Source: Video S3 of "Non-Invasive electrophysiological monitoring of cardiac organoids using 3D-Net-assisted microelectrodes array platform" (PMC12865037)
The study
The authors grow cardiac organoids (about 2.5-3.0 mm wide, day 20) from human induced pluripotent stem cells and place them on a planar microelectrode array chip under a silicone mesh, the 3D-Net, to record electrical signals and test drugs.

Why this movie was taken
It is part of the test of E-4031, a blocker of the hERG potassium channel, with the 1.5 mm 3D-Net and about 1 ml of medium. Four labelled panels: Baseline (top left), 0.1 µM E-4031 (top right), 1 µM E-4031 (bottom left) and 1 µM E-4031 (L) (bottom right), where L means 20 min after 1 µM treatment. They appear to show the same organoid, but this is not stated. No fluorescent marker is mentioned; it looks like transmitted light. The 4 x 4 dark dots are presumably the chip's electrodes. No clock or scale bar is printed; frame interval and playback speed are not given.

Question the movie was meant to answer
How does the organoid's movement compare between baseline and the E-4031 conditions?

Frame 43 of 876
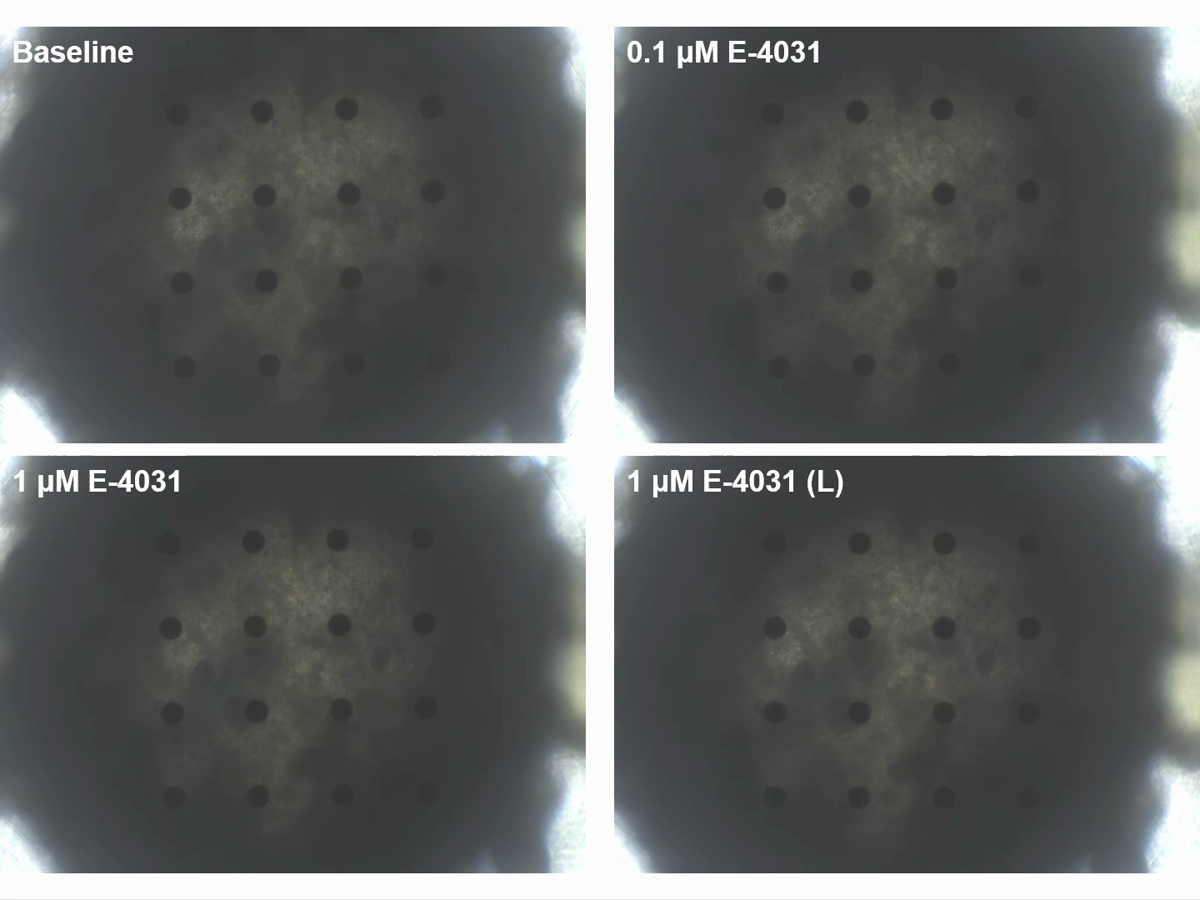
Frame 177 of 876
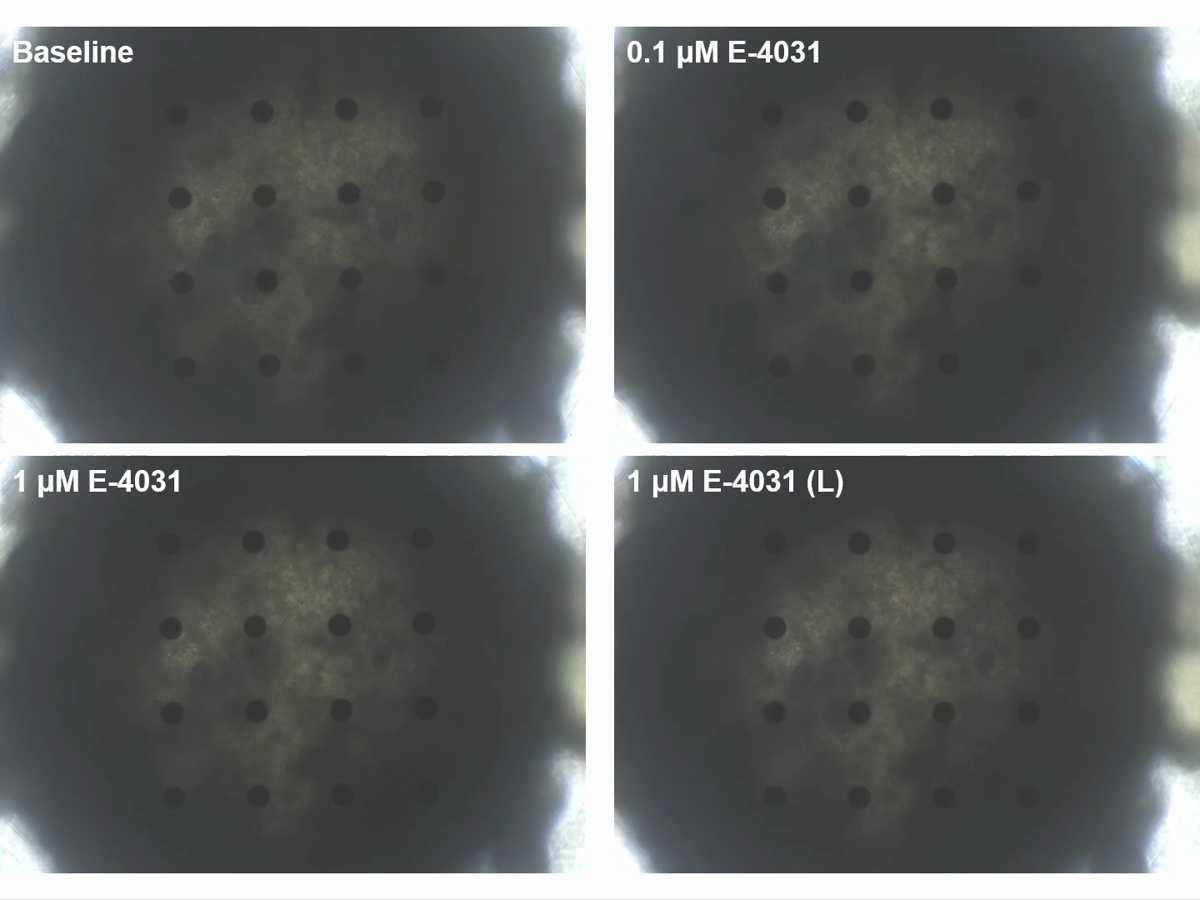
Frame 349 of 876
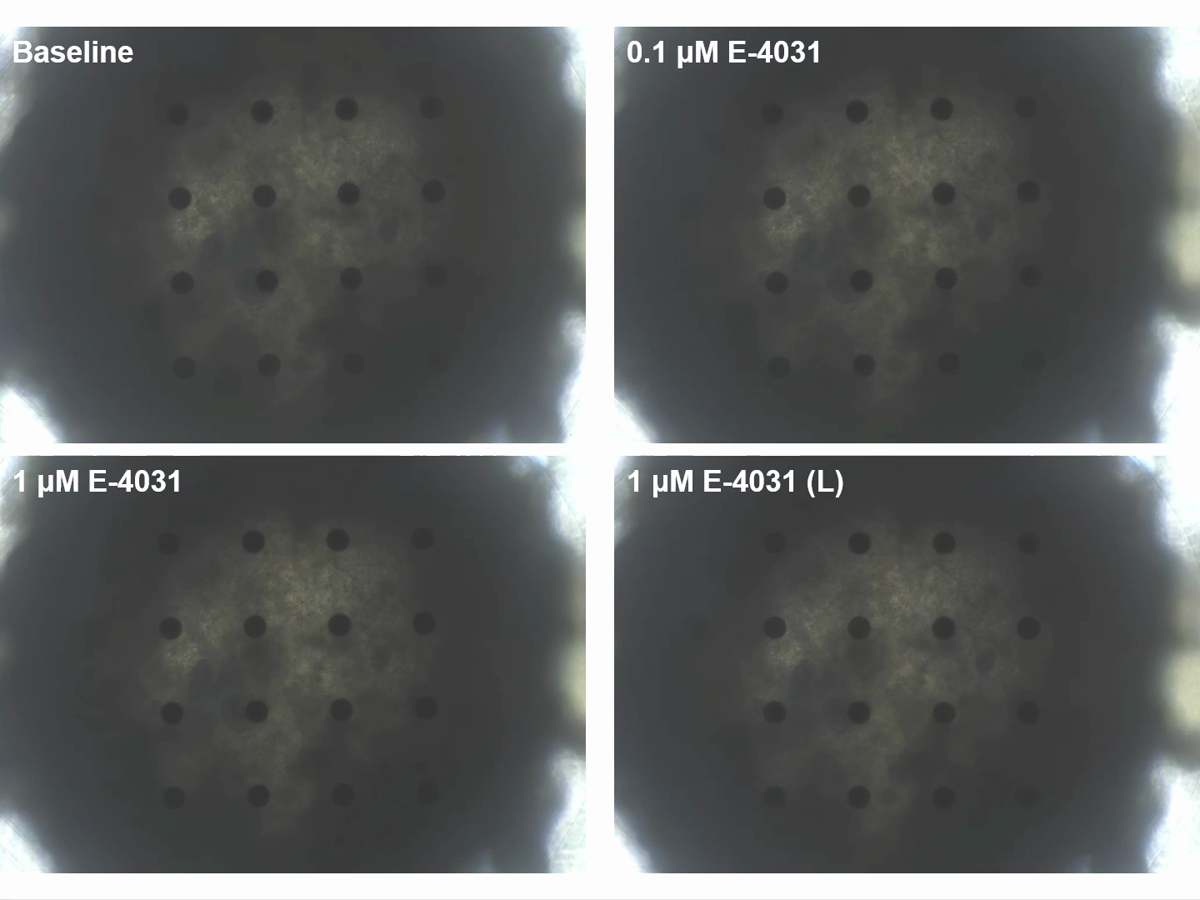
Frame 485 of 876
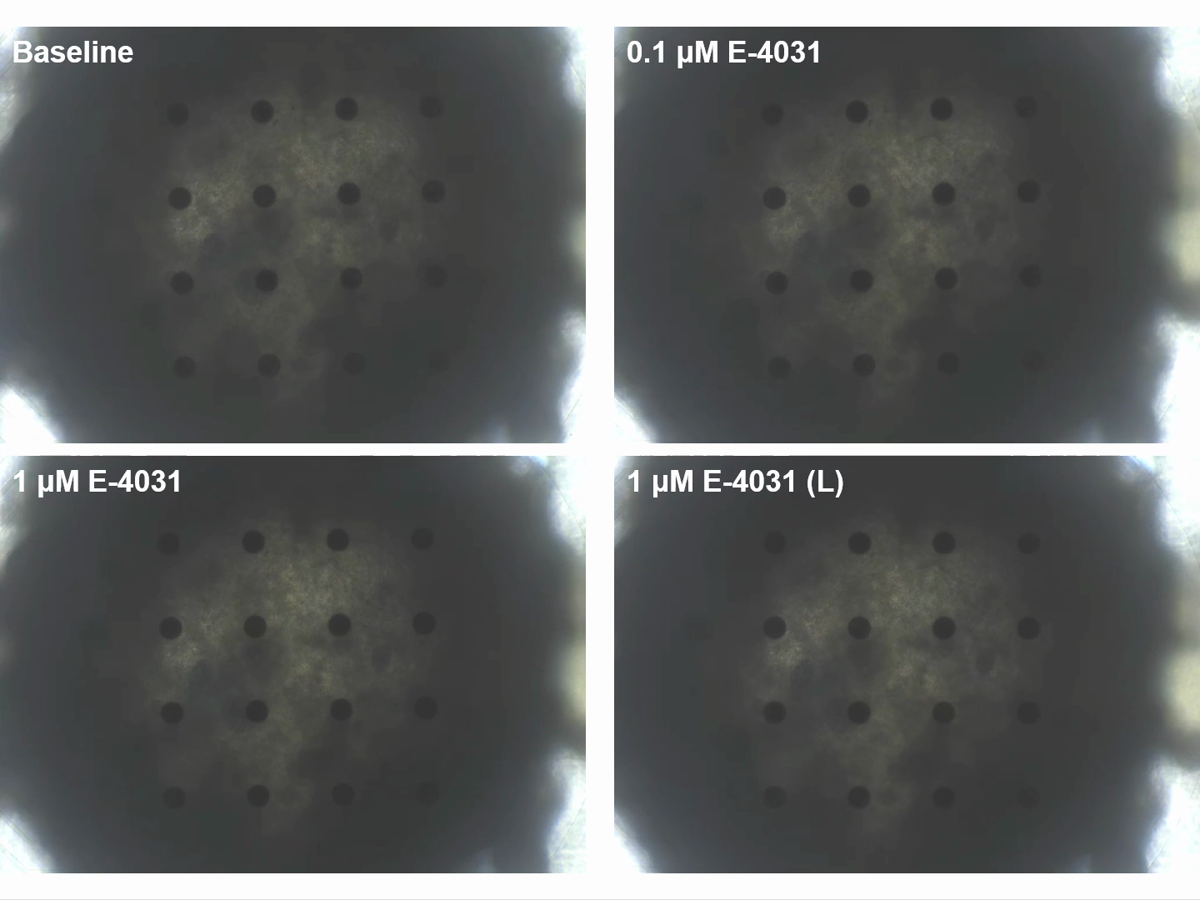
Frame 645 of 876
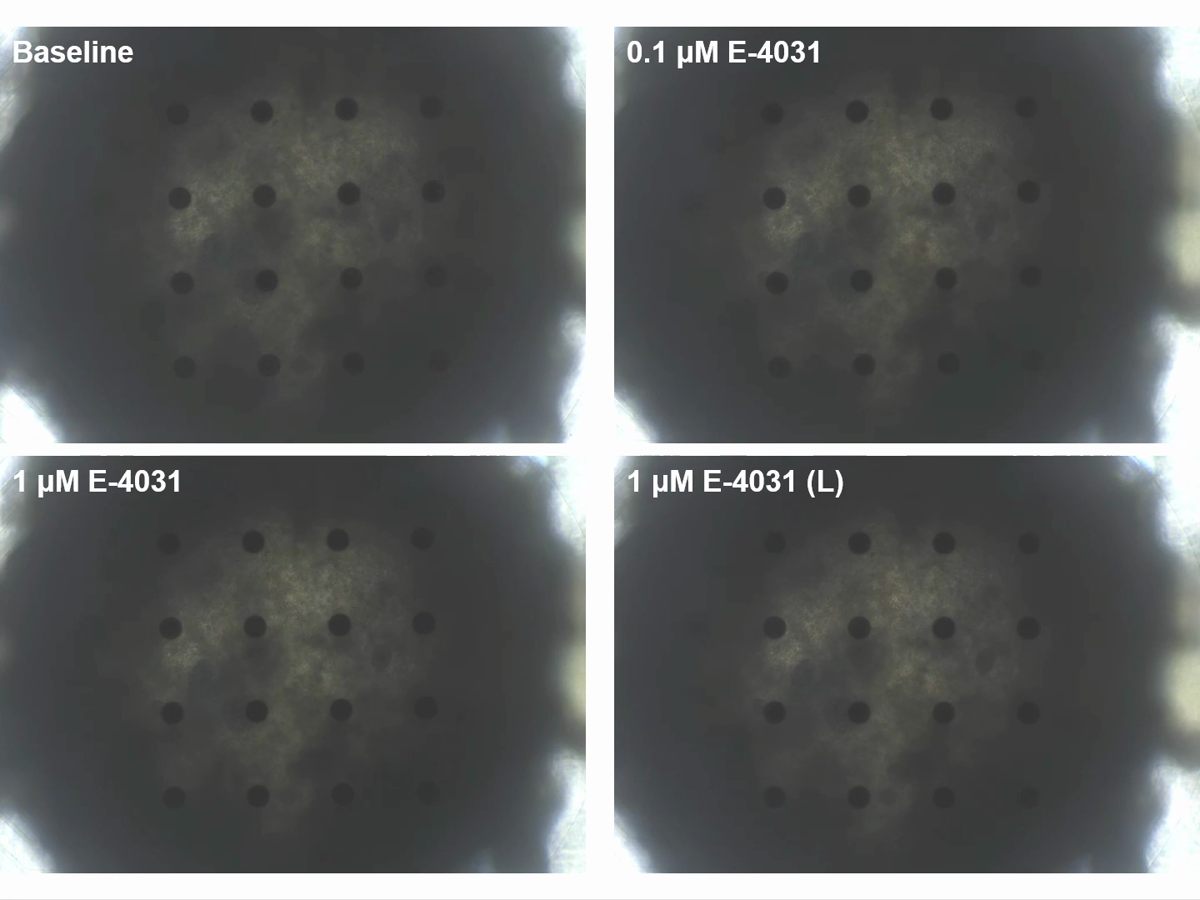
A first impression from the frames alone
Acute 1 µM gaps do not look like dropped beats from a steady clock. Visible twitches near frames 42, 265, 406, 554, 755 and 847 give gaps of about 223, 141, 148, 201 and 92 frames. Dividing by the baseline interval of about 41 gives roughly 5.4, 3.4, 3.6, 4.9 and 2.2, which are not consistently whole numbers, and periods modestly longer (44 to 50) fit no better. This weakens the idea that a pacemaker of fixed rate keeps firing while conduction fails on some cycles, and favours impulse generation that is itself unstable near threshold. The gaps also do not lengthen steadily toward arrest: the last is the shortest. The stop seen in the late recording therefore cannot be predicted from the trend within this clip. Five gaps are few, and a pacemaker whose own rate drifts could still be blocked intermittently.

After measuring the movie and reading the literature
Drugged heart organoid beats at irregular gaps
In one lab-grown heart organoid given a potassium-channel blocker, six full beats came at irregular gaps that rule out a clock as steady as before the drug with simple missed beats, but five gaps cannot tell a looser or drifting clock from unstable beat generation.

What would decide the question is missing: electrode traces from this clip. From motion alone, a clock as steady as baseline can be rejected, but a looser or drifting one cannot.

The observation is real. In one organoid after 1 µM E-4031, six contractions leave gaps of 224, 140, 148, 200 and 92 frames. Searched with the same beat template, baseline gives 22 peaks, 0.1 µM gives 21, and the late 1 µM panel none. Baseline gaps average 41.2 frames and vary by 2.8%. Two other movies, without E-4031, have no long pauses.

All six contractions are 76-108% of average size. In the pauses no whole-organoid movement above about 10% of a beat is present; estimates of the largest excursion range from 1.5% to 6%. A small local twitch, or excitation without movement, would be missed.

For a pacemaker that keeps baseline regularity and merely drops beats, gaps should be whole multiples. No fixed period from 38 to 55 frames fits better than random gaps do, and simulated clocks with up to 4% jitter never fitted so badly. That part of the first reader's argument stands.

The wider conclusion does not follow. With 8% jitter such a misfit arises in 6-16% of runs and with 12% in a third or more. A clock slowing from 44 to 51 frames comes close to whole numbers for four of the five gaps, a fit matched by 9% of random sets. Dropping the first gap alone lets a fixed 48.8-frame period fit at the 10% level. The gaps do not lengthen steadily, but five gaps cannot exclude a trend either (p 0.28).

I put automaticity close to failure at about 50% and exit block from a drifting or jittery pacemaker at about 33%. The paper's one plotted 1 µM gap looks electrically flat, and hERG block is known to depolarise, slow, destabilise and finally silence iPSC cardiomyocytes. Some published preparations instead beat faster. Neither potential nor pacemaker activity was measured here.

The paper reports a longer beat period and arrest but, in the text read, no irregular gaps. Fig 5E plots only two of four organoids, at about +49% and +118%, while the movie's mean gap is +290%. Irregular beating under E-4031 was already shown by video in engineered heart tissue. This is one more case, with a gap test that narrows the options slightly. The authors' 3 min electrode recordings could settle it: regular small potentials in the pauses would favour block.

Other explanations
(a) Exit block from a pacemaker whose period drifts or jitters more than baseline, about 33%. For: a clock slowing from 44 to 51 frames gives 4.95, 3.00, 3.08, 4.04, 1.81, rms 0.095, matched by 9% of random sets (14-15% with wider drift); dropping gap 1 also brings a fixed period close. Against: neither is significant, the last gap misses by 0.19 cycle, and no mechanical trace of blocked beats; but pacemaker tissue too small to move the organoid would be invisible. (b) Slowed pacemaker with large random period changes and no threshold effect, about 12%; these data cannot separate it from the leading reading. (c) Clock as steady as baseline with simple skips, about 3%: contradicted. Wenckebach-type block was not modelled. (d) Splicing, dropped frames or codec, about 2%: same codec pulses in the silent panel, continuous background change in pauses, no repeated frames.

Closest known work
Nearest: PMC3197640 (opened): human engineered heart tissue on video, E-4031 gives irregular beating with significant RR scatter from 10 nM. Same drug, 3D human tissue, video readout. What is left as new: one cardiac organoid at 1 µM, the measured gaps, and a test against multiples of its own baseline period; the irregularity itself is not new. PMC4771667 (opened): all but one hESC-derived aggregate arrhythmic or stopped at 500-700 nM E-4031. PMC10143097 (opened): arrest at 1 µM, but fast fibrillation-like firing at 100 nM, unlike here. PMC7582727 (opened): hERG block by BeKm-1 slows, destabilises, depolarises and arrests. PMC3396384 (opened): 5 µM E-4031 depolarised 13 of 21 clusters. PMC13174630 (opened): noise-supported firing near arrest in sinoatrial cells, a different system. PMC5140066 and PMC8433465 (opened): hERG-blocker arrhythmia, no such pauses in passages read.

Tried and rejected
Frame differences alone: contaminated by codec pulses in all panels. Projecting the late panel failed on array size; rerun with alignment in a check, no beats. Stacking pauses at assumed periods 38-55: -0.006 to -0.010 of a beat, nothing. Block energy in a check included clipped margins; replaced by a check. Period 28.6 gives 7.83, 4.91, 5.19, 7.01, 3.23 with slightly lower phase error (0.157), but is faster than baseline and was picked from a free search. Leave-one-out: dropping gap 1 or 4 improves the fixed clock (chance 0.10, 0.24); dropping 2, 3 or 5 does not (0.54-0.65). Trend of gaps with order: Spearman -0.6, p 0.28, so a trend is neither shown nor excluded. Contraction duration too coarsely sampled to use.

